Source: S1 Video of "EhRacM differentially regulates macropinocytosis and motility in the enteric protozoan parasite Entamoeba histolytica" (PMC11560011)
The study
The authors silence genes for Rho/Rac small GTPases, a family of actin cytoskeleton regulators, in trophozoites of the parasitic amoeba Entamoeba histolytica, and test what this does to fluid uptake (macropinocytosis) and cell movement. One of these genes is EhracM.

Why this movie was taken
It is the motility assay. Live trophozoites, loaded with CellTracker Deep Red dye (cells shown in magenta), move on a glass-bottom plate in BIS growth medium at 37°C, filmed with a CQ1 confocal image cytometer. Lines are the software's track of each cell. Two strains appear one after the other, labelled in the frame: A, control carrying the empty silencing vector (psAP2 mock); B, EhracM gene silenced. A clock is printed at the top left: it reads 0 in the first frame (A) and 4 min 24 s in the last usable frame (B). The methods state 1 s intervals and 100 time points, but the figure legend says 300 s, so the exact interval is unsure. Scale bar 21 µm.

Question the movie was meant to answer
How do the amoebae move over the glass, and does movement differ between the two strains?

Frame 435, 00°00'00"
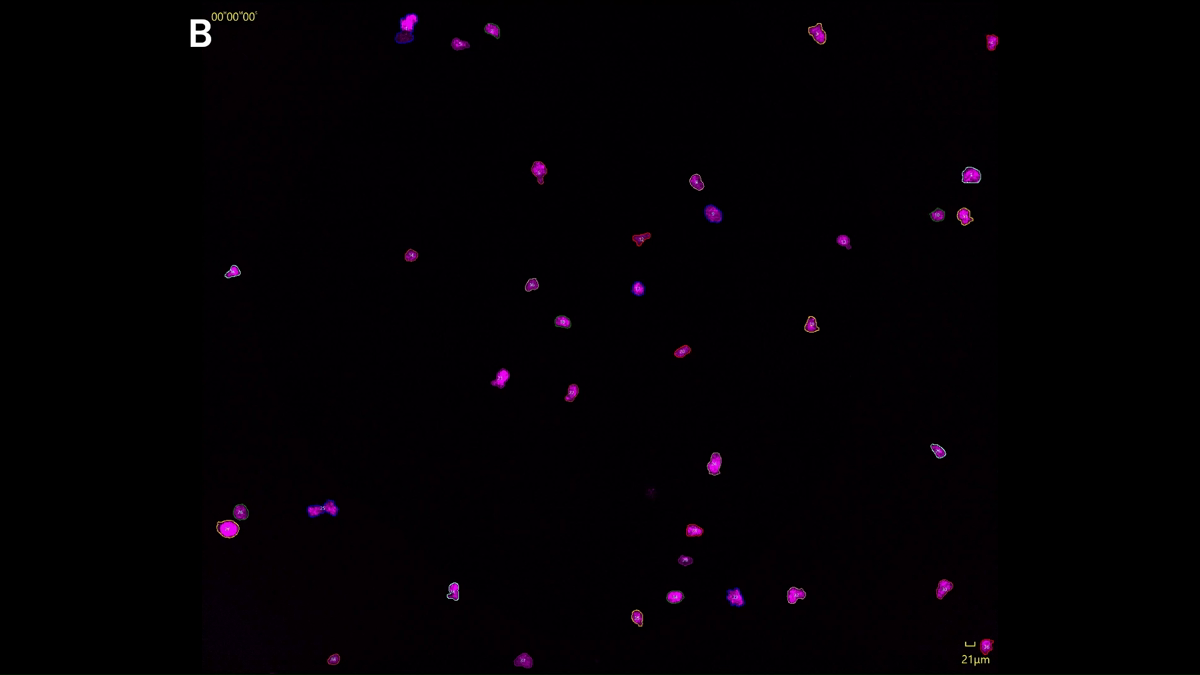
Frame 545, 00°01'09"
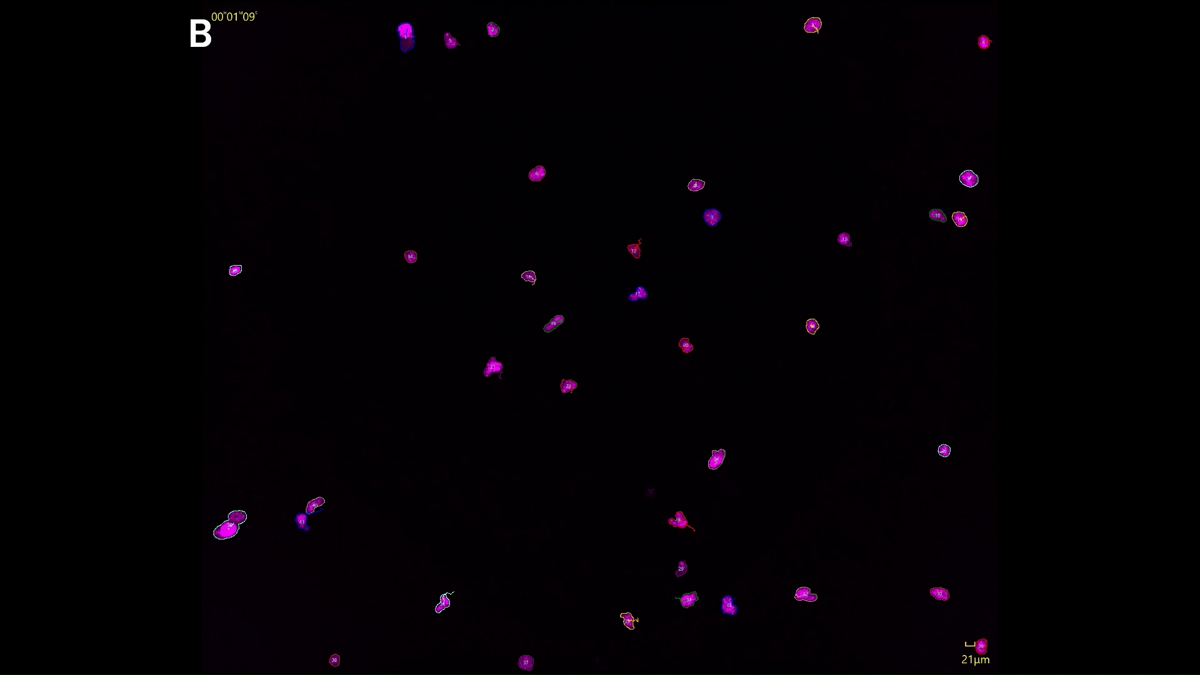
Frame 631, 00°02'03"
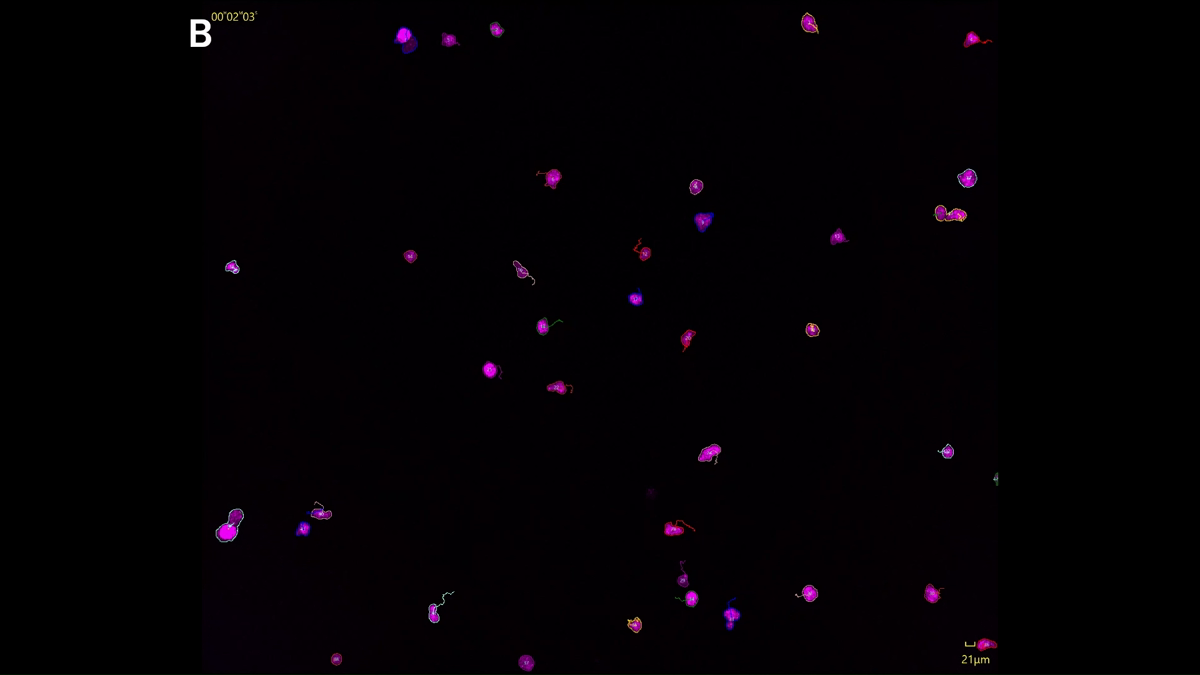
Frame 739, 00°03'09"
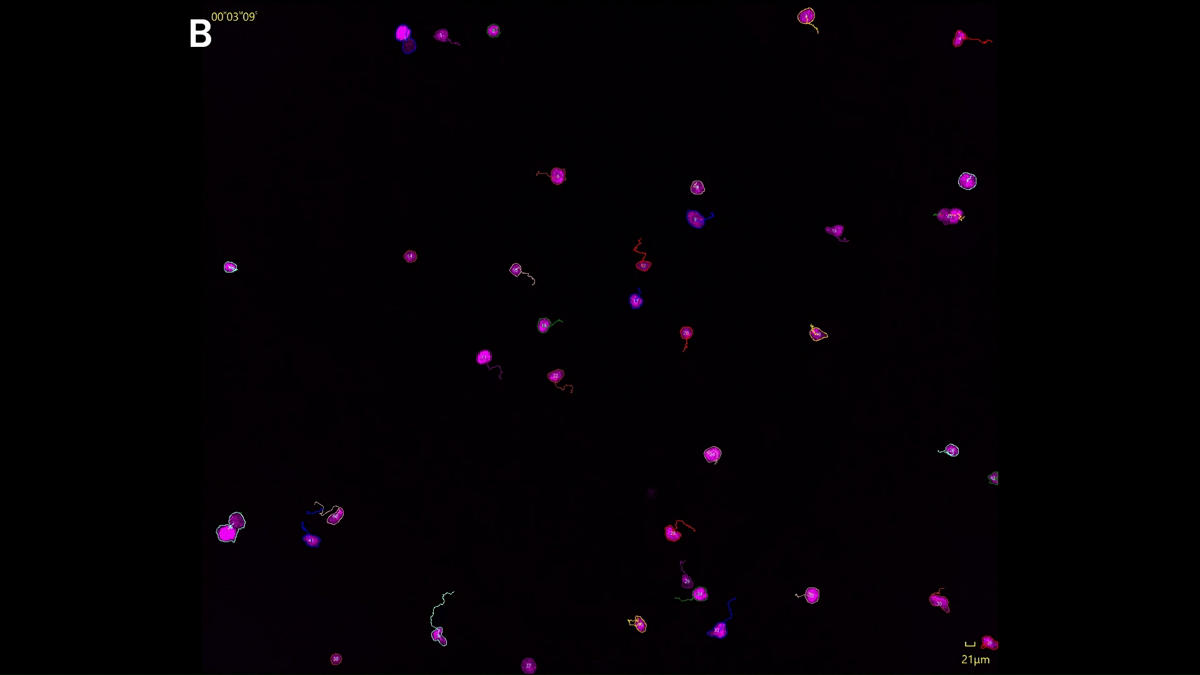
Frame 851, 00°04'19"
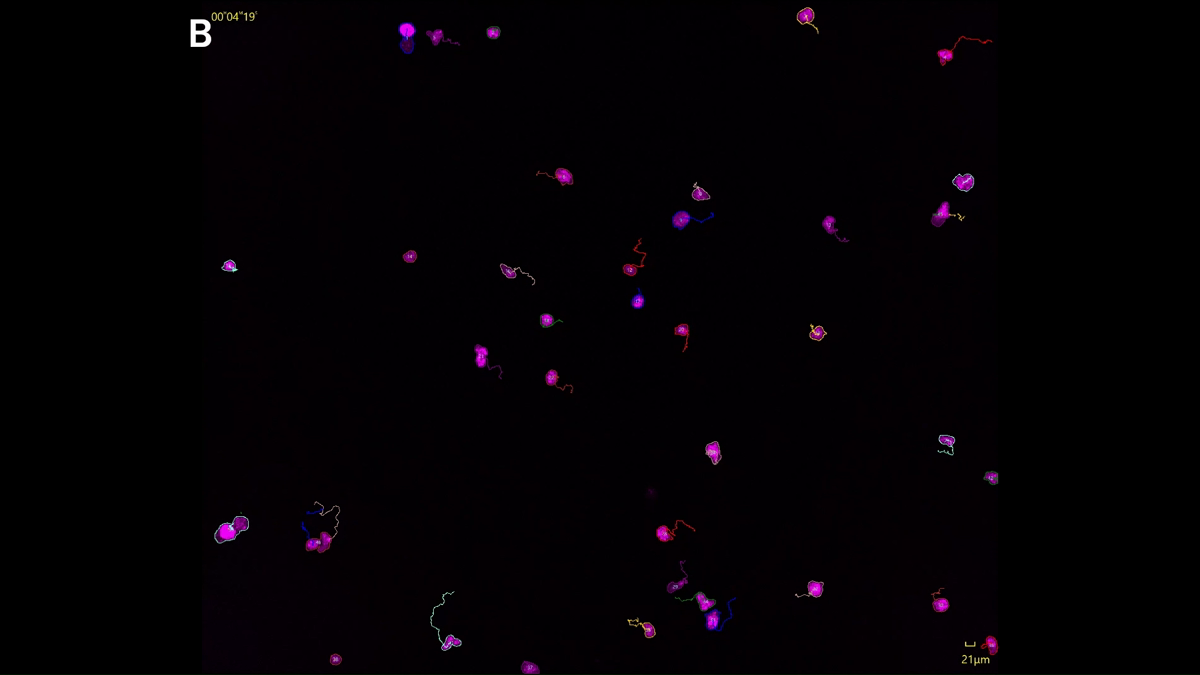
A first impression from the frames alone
EhracM silencing lowers directional persistence without slowing crawling. Seen/measured in the notes: path speed is at least as high after silencing (median 0.34 against 0.27 µm/s), while net distance divided by path length falls from 0.78 to 0.49. Turns beyond a right angle per 20 s rise from about 1% to about 20%. The gap survives coarser sampling (40 s: 0.67 against 0.90) and size matching, so centroid wobble does not explain all of it. The contact sheets agree: control tracks are smooth arcs, silenced tracks are hooked and kinked. Inference: EhRacM helps one front stay dominant or suppresses rivals, so the speed and steering machinery can be separated. Limits: one field per strain, and culture state is not controlled.

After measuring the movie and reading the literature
Amoebae without EhRacM crawl but keep turning
In this movie, amoebae with the EhracM gene silenced crawl about as fast as control amoebae but change direction more often, which is the result the paper itself measured and reported.

Entamoeba trophozoites crawl by pushing out pseudopods, and how long they hold a course is separate from how fast they go. The first reader saw that amoebae with EhracM silenced move as fast as controls but wander. I retracked both halves of the movie, and this holds for the one field shown per strain.

Of 33 silenced cells, 32 travel less straight than the median of 40 control cells; a straightness below 0.7 occurs in 27 of 33 silenced and 12 of 40 control cells, so the strains overlap. Turns over a right angle between 21 s steps rise from 10% to 27%. A persistent random walk gives a persistence time of 59 s in controls and 19 s in silenced cells. Path length is greater in silenced cells at full sampling but not at 40 s (p=0.7), so 'not slower' is the safe statement.

The proposed refutation, taking the path from elsewhere in the cell, does not refute it. The gap remains for the largest inscribed circle (0.86 against 0.67 at 40 s) and for the rear (0.58 against 0.38), although my rear depends on travel direction and is biased. The nucleus cannot be seen. Size-matched, isolated and moving cells keep the gap. Two measurements go the other way: a high threshold abolishes the difference at full sampling and narrows it at 40 s, and net distance does not differ in this field.

What cannot be tested is cause. There is one field per strain, I found no rescue in the text, and the opened movie has no silenced cells. The reader's mechanism, one dominant front, is also untested. Protrusions per cell are equal (0.66 and 0.65), which gives it no support, but the counter, correct on synthetic cells, saw only one lobe in two two-part real cells.

None of this is new. Fig 3B plots it in 154 control and 121 silenced cells, with straightness about 0.66 and 0.37 and total distance unchanged, and the text concludes that EhRacM acts 'particularly in cell persistence'. The discussion considers lamellipodia, signalling and competition with macropinocytosis. The same group's 2026 paper finds the same phenotype on silencing EhGEFM in three replicates and proposes that the pair keeps front-rear polarity. What I add is descriptive: persistence times, turn counts, and a clock that fits 2.67 s rather than 1 s intervals. The finding is real and is the movie's intended result.

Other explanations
1) Centroid wobble or segmentation. For: silenced cells are larger and brighter (177 vs 129 px, 121 vs 86 grey levels); threshold 80 removes the full-sampling gap. Against: the gap stays at 21 and 40 s for every threshold and centre tried; fitted noise is equal and 2-3 µm of added jitter would be needed. About 5%.
2) Size or contact. The paper reports larger silenced cells (Fig 2B text). Against: within each strain larger cells are straighter (rho 0.45, 0.36), and size-matched and isolated subsets keep the gap. About 3%.
3) Culture, well or clone difference. Untestable in one field per strain; no rescue found. Against: growth is equal (S4 Fig) and EhGEFM silencing matches. About 15-20%.
4) Competition with increased macropinocytosis (authors' alternative). Not visible here; EhgefM silencing lowers persistence without changing uptake. About 20% as a contributor.
5) Altered Ras/PI3K signalling (authors' suggestion). Untested here, about 40%; overlaps with front dominance, so these do not sum to 100%.

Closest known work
PMC11560011 (passages, Fig 3 and S4 opened): same strains, same movie, same conclusion. Left over: fitted persistence time and turn counts, absent from the passages read; these are a re-description of the same effect.
PMC13327543 (passages opened; figures not): same group, 2026. EhgefM silencing lowers confinement ratio with speed unchanged, in three replicates; it restates the EhracM result and proposes EhGEFM-EhRacM stabilises lamellipodia and front-rear polarity, essentially the first reader's inference. Differs in the gene silenced.
Abstracts only, not opened: PMC6926487 (WASP confines active Rac in Dictyostelium), PMC4179493 (Rac1 focused to one protrusion for linear migration), PMC2920832 (pseudopod ordering and correlated random walk).

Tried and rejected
None of these removes the gap at 21-40 s: duplicated frames (100-102 distinct time points), drift (mean displacement about 11 and 15 µm), jitter, contact, merges, size, non-moving cells, early versus late half, threshold 30/45/80, inscribed-circle and rear centres. Threshold 80 at full sampling does remove it. Zigzag left-right alternation: 0.52-0.61 mock, 0.52-0.56 silenced, no clear difference. More simultaneous protrusions: no difference. Higher speed: in the walk fit and raw path only, not at coarse sampling, so dropped. A check crashed and was rerun as a check.

